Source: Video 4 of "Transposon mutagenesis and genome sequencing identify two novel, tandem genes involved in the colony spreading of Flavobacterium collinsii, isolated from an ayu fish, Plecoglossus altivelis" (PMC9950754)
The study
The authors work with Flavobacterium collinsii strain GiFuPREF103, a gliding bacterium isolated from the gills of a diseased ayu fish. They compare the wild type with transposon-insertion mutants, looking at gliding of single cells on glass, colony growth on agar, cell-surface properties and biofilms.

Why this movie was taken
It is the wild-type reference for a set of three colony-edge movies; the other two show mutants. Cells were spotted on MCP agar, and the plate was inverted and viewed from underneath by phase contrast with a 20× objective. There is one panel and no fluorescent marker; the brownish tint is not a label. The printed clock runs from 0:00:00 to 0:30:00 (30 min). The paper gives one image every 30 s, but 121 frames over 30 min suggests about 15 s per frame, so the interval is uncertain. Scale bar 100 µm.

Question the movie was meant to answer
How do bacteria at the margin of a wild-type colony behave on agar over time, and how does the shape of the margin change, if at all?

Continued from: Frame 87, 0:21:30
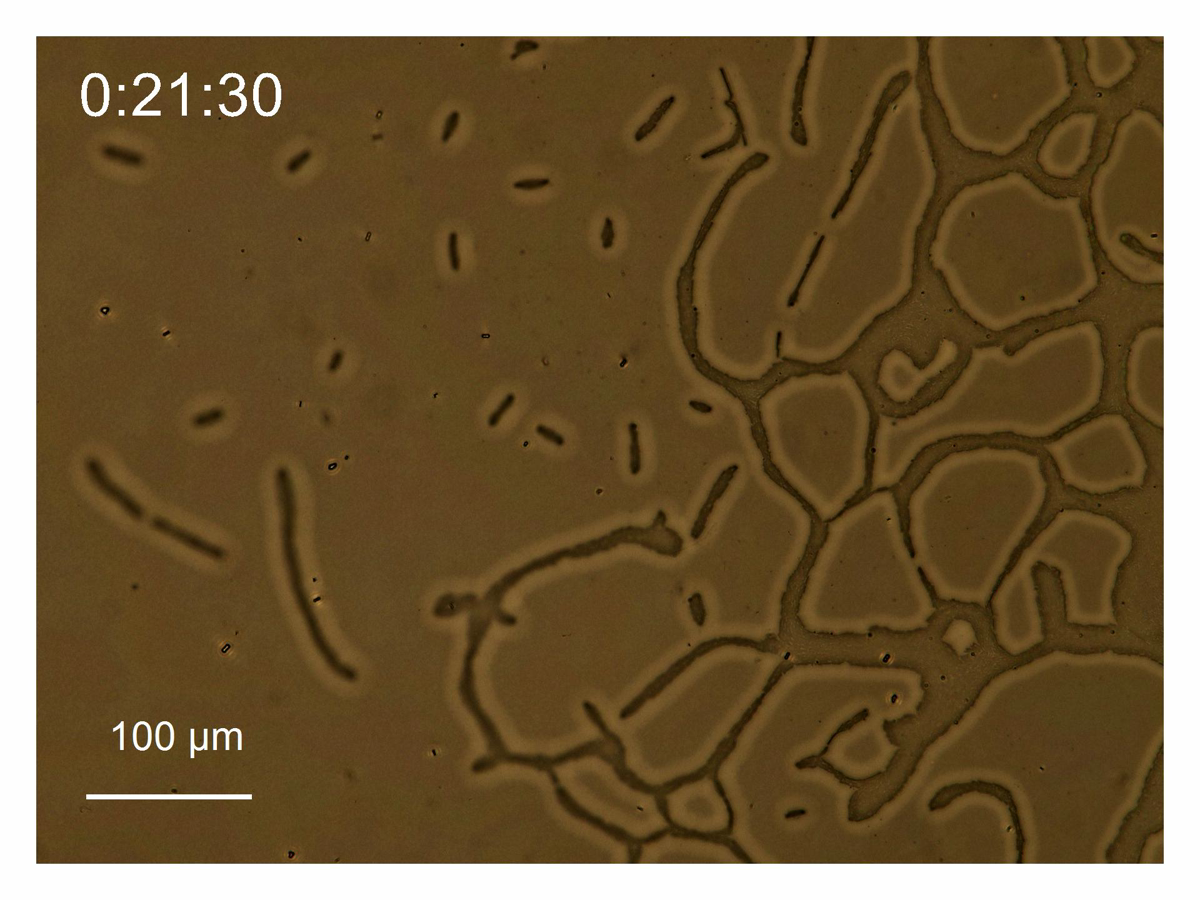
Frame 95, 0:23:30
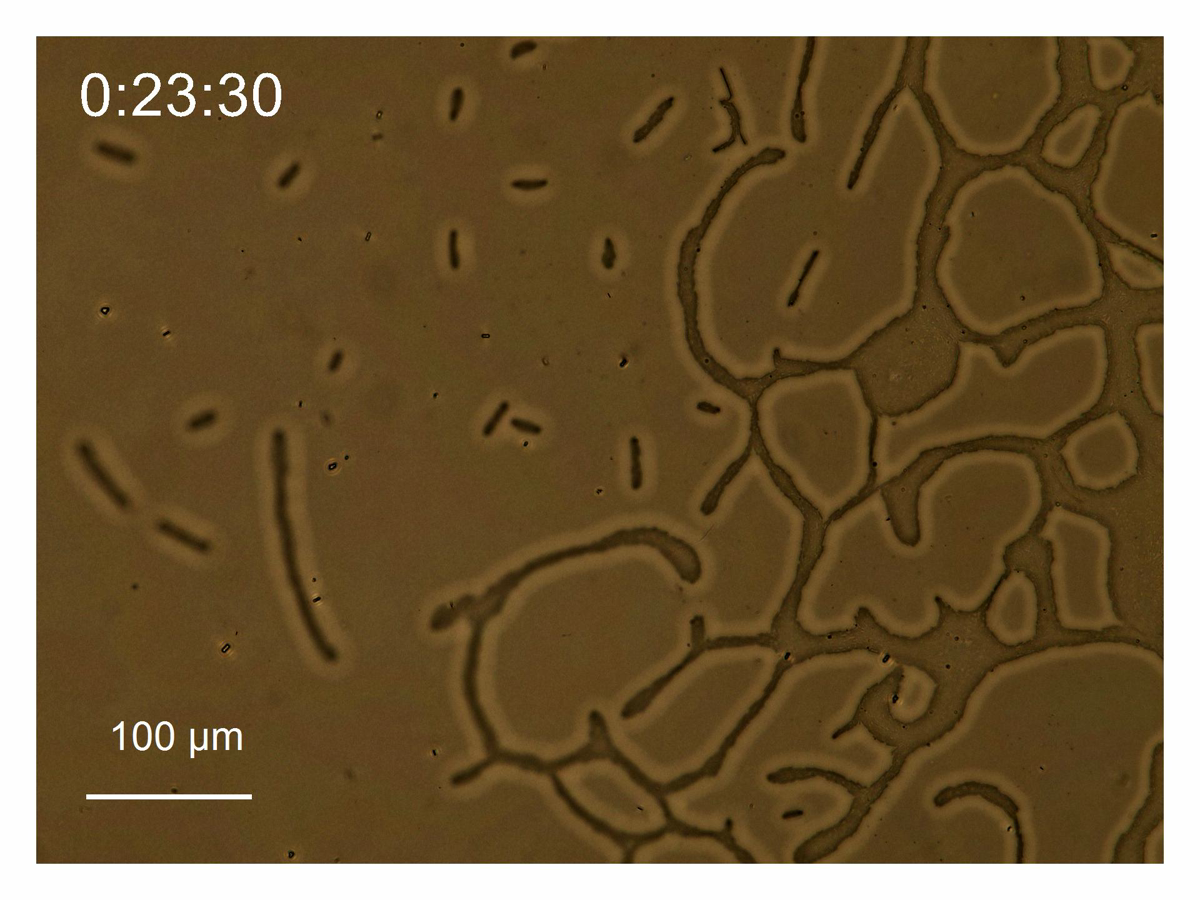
Cells in the thick interior trunks finish closing small agar openings, while lightly supplied walls fail. The small round opening in the lower trunk vanishes by 22:30. The hooked remnant of the kidney-shaped opening rounds up by 21:45, shrinks slowly, then all but disappears between 23:15 and 23:30. Rounding before closure suggests that film surface tension works alongside cells gliding in.

Nearby, the break in the partition that snapped near 21:15 widens from a few micrometres to about 30 µm by 22:30, fully merging two loops. Its upper piece shortens into a thick, blunt finger and its lower piece becomes a stub, consistent with cells packing back toward better-stocked ends. A neighbouring finger meets the opposite wall by 22:15 and seals a new loop. The trunk lobe advances about 40 µm (near 20 µm/min), while a side branch curls around fresh agar.

Two detached groups rejoin the network by 23:30, one by moving inward. Farther out, the long strand glides along its axis, whereas the split strand's halves separate by roughly 20 µm, so their alignment did not keep them together.

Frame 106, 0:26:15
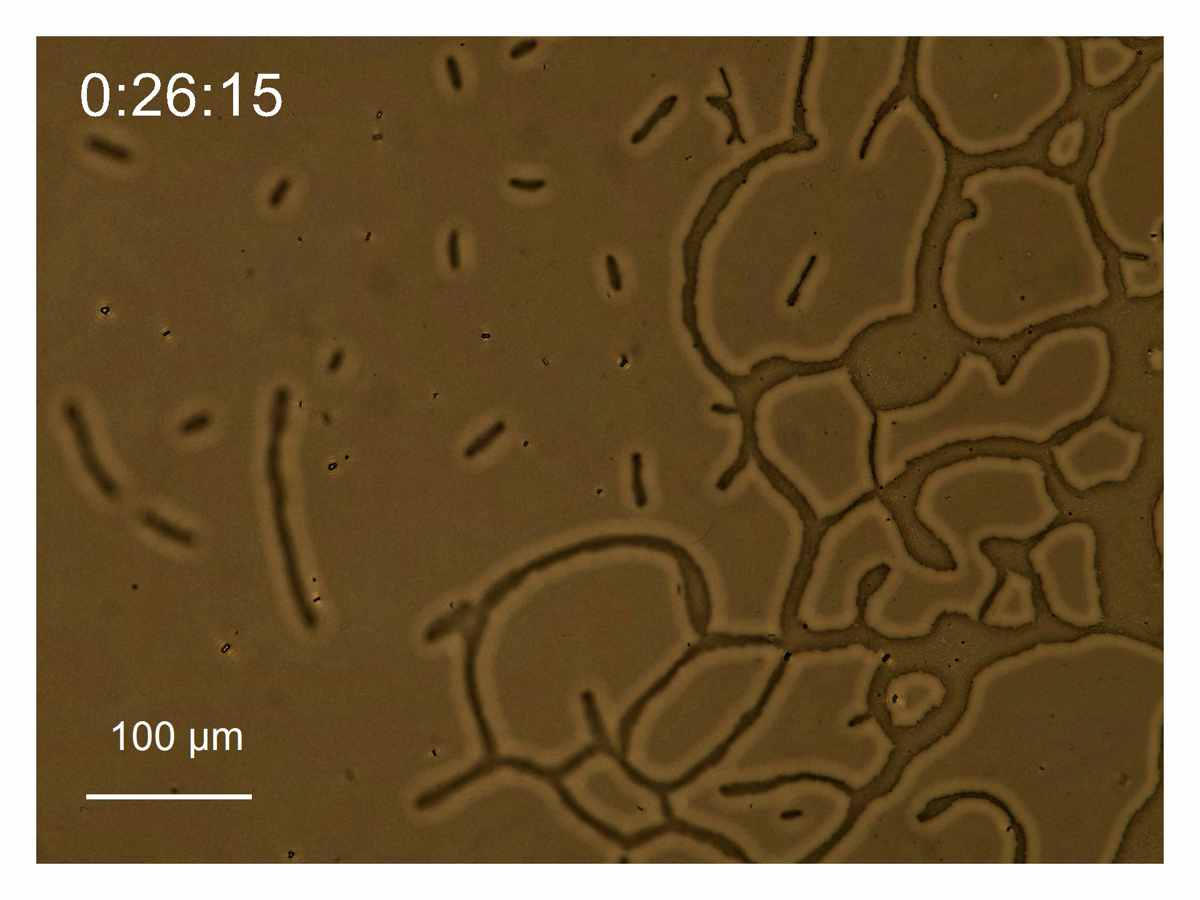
Cells are joining more links than they break, and several free arms regain partners at once. The long outer arm advances about 33 µm (near 12 µm/min) until its head meets the facing node between 25:45 and 26:15, closing a large loop. The head slims as it arrives, so its cells are probably spreading into the junction. The free branch beside this node also reaches its neighbour, while the long wall of the large outer loop, free at its upper end since about 15:30, meets the strand above by about 25:15. The curled side branch seals into a ring by 24:00.

Thick trunks continue to supply fingers: the interior lobe lengthens by roughly 25 µm and narrows, while a trunk stub becomes a curved, stalked club. Two outer branches also extend by about 20–30 µm.

Two detached groups touch by 24:00 and realign into one rod-like raft, consistent with adhesion, capillarity and gliding along a shared axis. Another group rejoins a strand. The long leading strand glides about 25 µm along its axis, now running parallel to the margin rather than away from it. The leading half of the split strand has turned the same way, and the halves roughly hold their gap.

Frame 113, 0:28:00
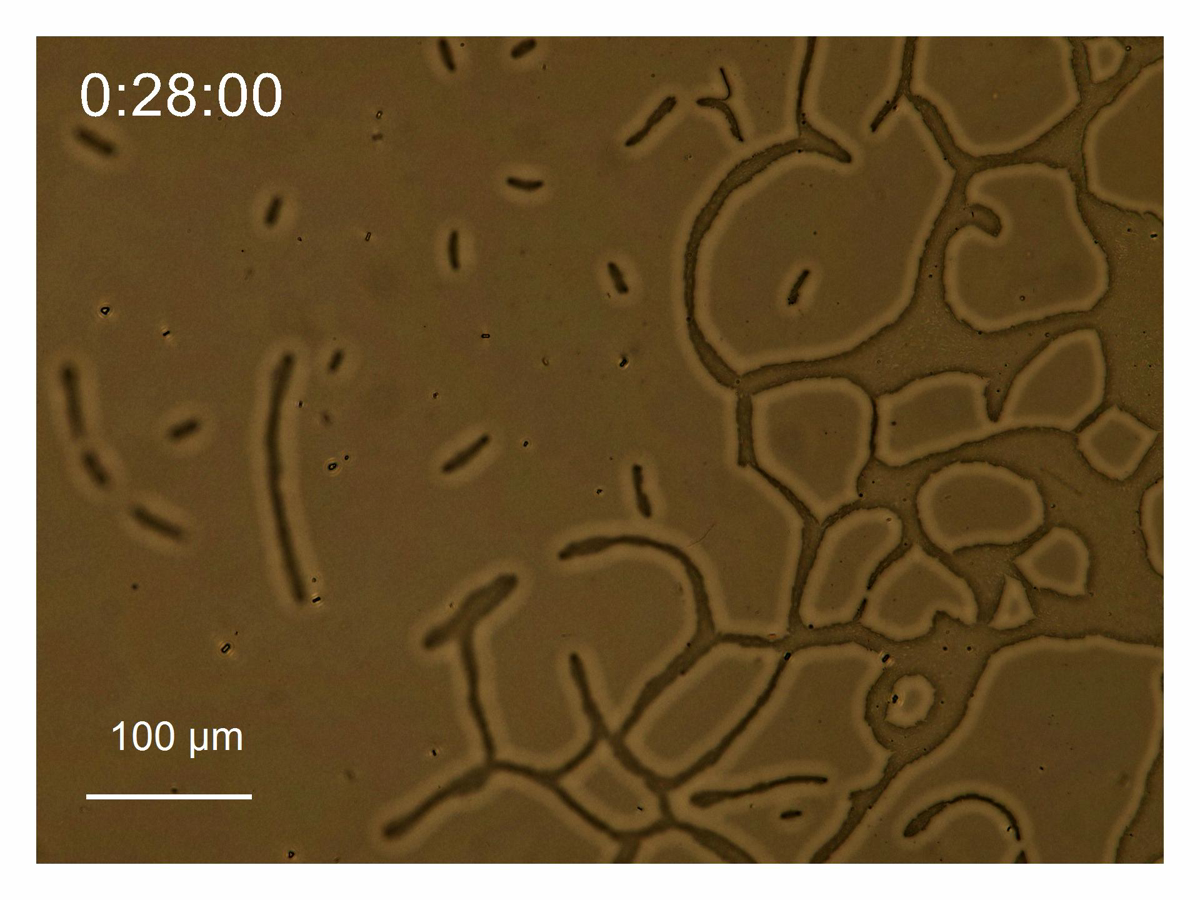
Interior cells keep sealing loops and filling agar, while thin outer walls fail again. A spike from the thick sheet lengthens about 22 µm across an elongated loop and at 28:00 stands only some 5 µm from the opposite wall. Two nearby fingers fuse with facing walls by about 27:30, although the base of one is already nearly severed at 28:00. Two small openings vanish by 28:00, and the broad node's angular edges smooth out, consistent with cells gliding in while film surface tension shapes the edge.

Where the large outer loop's long wall recently fused, a spur now extends about 23 µm beyond the junction. Its arriving cells have probably kept gliding, rather than all dispersing into the node.

Lower on the margin, a loop's outer wall parts by 26:45. The gap reaches roughly 30 µm as both ends thicken, suggesting that cells pack back from the break. A strand and a curved club also detach at their thin bases, though their heads advance.

The long leading strand glides about 20 µm along its axis, while one half of the split strand divides again.

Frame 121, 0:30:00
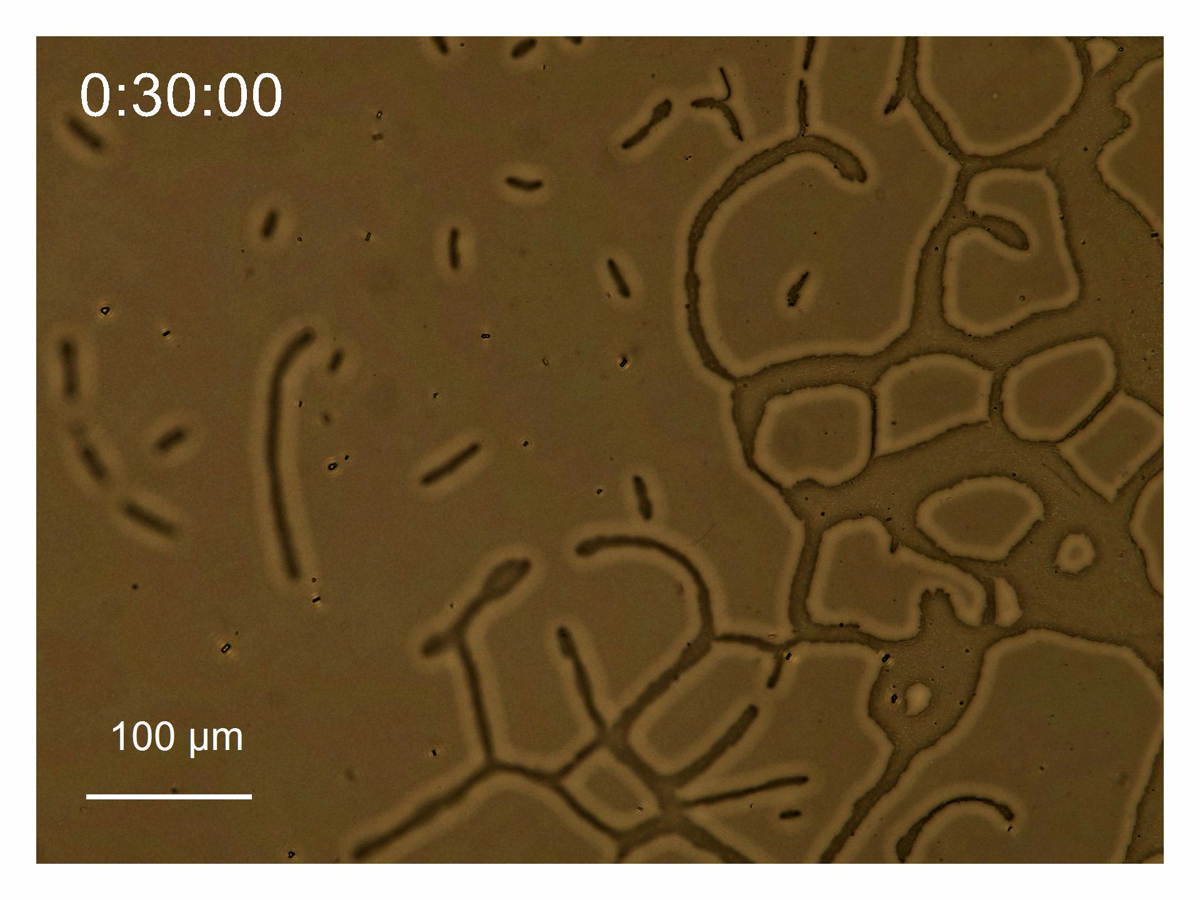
Cells end the movie still trading thin links for moving heads and filled agar. The interior sheet makes the broadest advance: its front moves about 40 µm along the base of a loop and reaches the margin wall by about 29:45, and a spike from the sheet fuses across the elongated loop by 28:15, splitting it in two. A partition between two interior loops parts by 28:15, and its two pieces shrink back into the surrounding trunks, consistent with gliding or film tension. A nearby opening is invaded from one side, then rounds up to about 20 µm by 30:00. Traffic also runs the other way: the diamond-shaped opening enlarges as its wall thins, so interior agar is not simply being filled.

The stalked club lengthens about 26 µm (near 13 µm/min) and the outer loop's spur about 15 µm, while the strand above the spur thins and breaks. A lower link snaps by 29:45, leaving a thick-headed finger.

The long leading strand glides about 20 µm along its axis as its head curves toward the colony, so detached cells do not move strictly outward. Over 30 minutes, the wild-type margin thus remains a dynamic network, probably maintained by collective gliding, adhesion and capillarity.

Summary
Wild-type *F. collinsii* cells at the colony edge form a network of strands, loops and detached groups, which they rebuild within minutes, too quickly for growth to account for it. Relatives glide by moving surface adhesins with proton-powered motors (PMC8986121). Here, packed cells probably glide together, held by adhesion and a shared liquid film.

Strands fused and loops closed by 1:45, while thin necks broke. From about 2:15 a thickening travelled around the leading ring, carrying an embedded speck at about 30 µm/min, and the thinned wall behind it parted by 6:30, consistent with departing cells depleting it. The ring closed again by 9:00, but its outer wall fell apart between 18:00 and 19:45. Fingers fed by thick trunks typically advanced at 13–23 µm/min. Interior sheets filled corners and small openings, mostly from about 16:00; several openings vanished by 23:30 and 28:00, although others enlarged late. Detached groups moved, split and merged throughout. Their independent movement shows that they need no link to the colony; *F. johnsoniae* microcolonies also move and merge as units, driven by the gliding machinery (PMC8481357).

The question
Wild-type margin cells spread as strands and groups rather than as a solid front, and the margin changes shape continuously through extension, breakage, fusion and loop closure. The movie answers this clearly for one field over 30 minutes. Frames 0:00, 7:00 and 12:45 show turnover of links; 21:30 and 30:00 show detached rafts farther out and broader interior sheets. The connected edge made little net advance, whereas the leading detached strand's head travelled about 220 µm by 21:30, some 175 µm of it directly outward. Later it turned to run along the margin, as the second long strand had done earlier.

The movie answers only partly how this happens: single cells appear at best as faint streaks in thick sheets and cannot be followed, gliding cannot be separated from film flow, and the mutants are not shown here.

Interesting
1. The interior partly resembles a coarsening foam: loops merge, corners round and small openings shrink before vanishing, although new loops also form. Film surface tension may shape the colony alongside motility; in another gliding *Flavobacterium*, capillarity and gliding together guide spreading around other colonies (PMC7784876). I am moderately confident. Varying agar wetness or adding a mild surfactant, and stopping gliding with a proton-motive-force inhibitor, would separate the two.

2. Motility appears uneven. The severed club's head advanced while its tail stayed until it snapped by 21:15, and one thin group ahead of the network hardly moved through 12:45 while others travelled far. Cells may differ in motor activity, adhesin content or anchorage. The difference is clear, its cause unknown. Sparse fluorescent labelling with adhesin staining could test it.

3. The long outer wall of the large outer loop kept nearly the same path for 30 minutes despite losing and regaining its links at both ends and carrying internal traffic. Cells may follow deposited material or a groove in the agar. My confidence is low, since simple anchorage could suffice. Staining the surface or tracking cells that reach vacated paths would help.

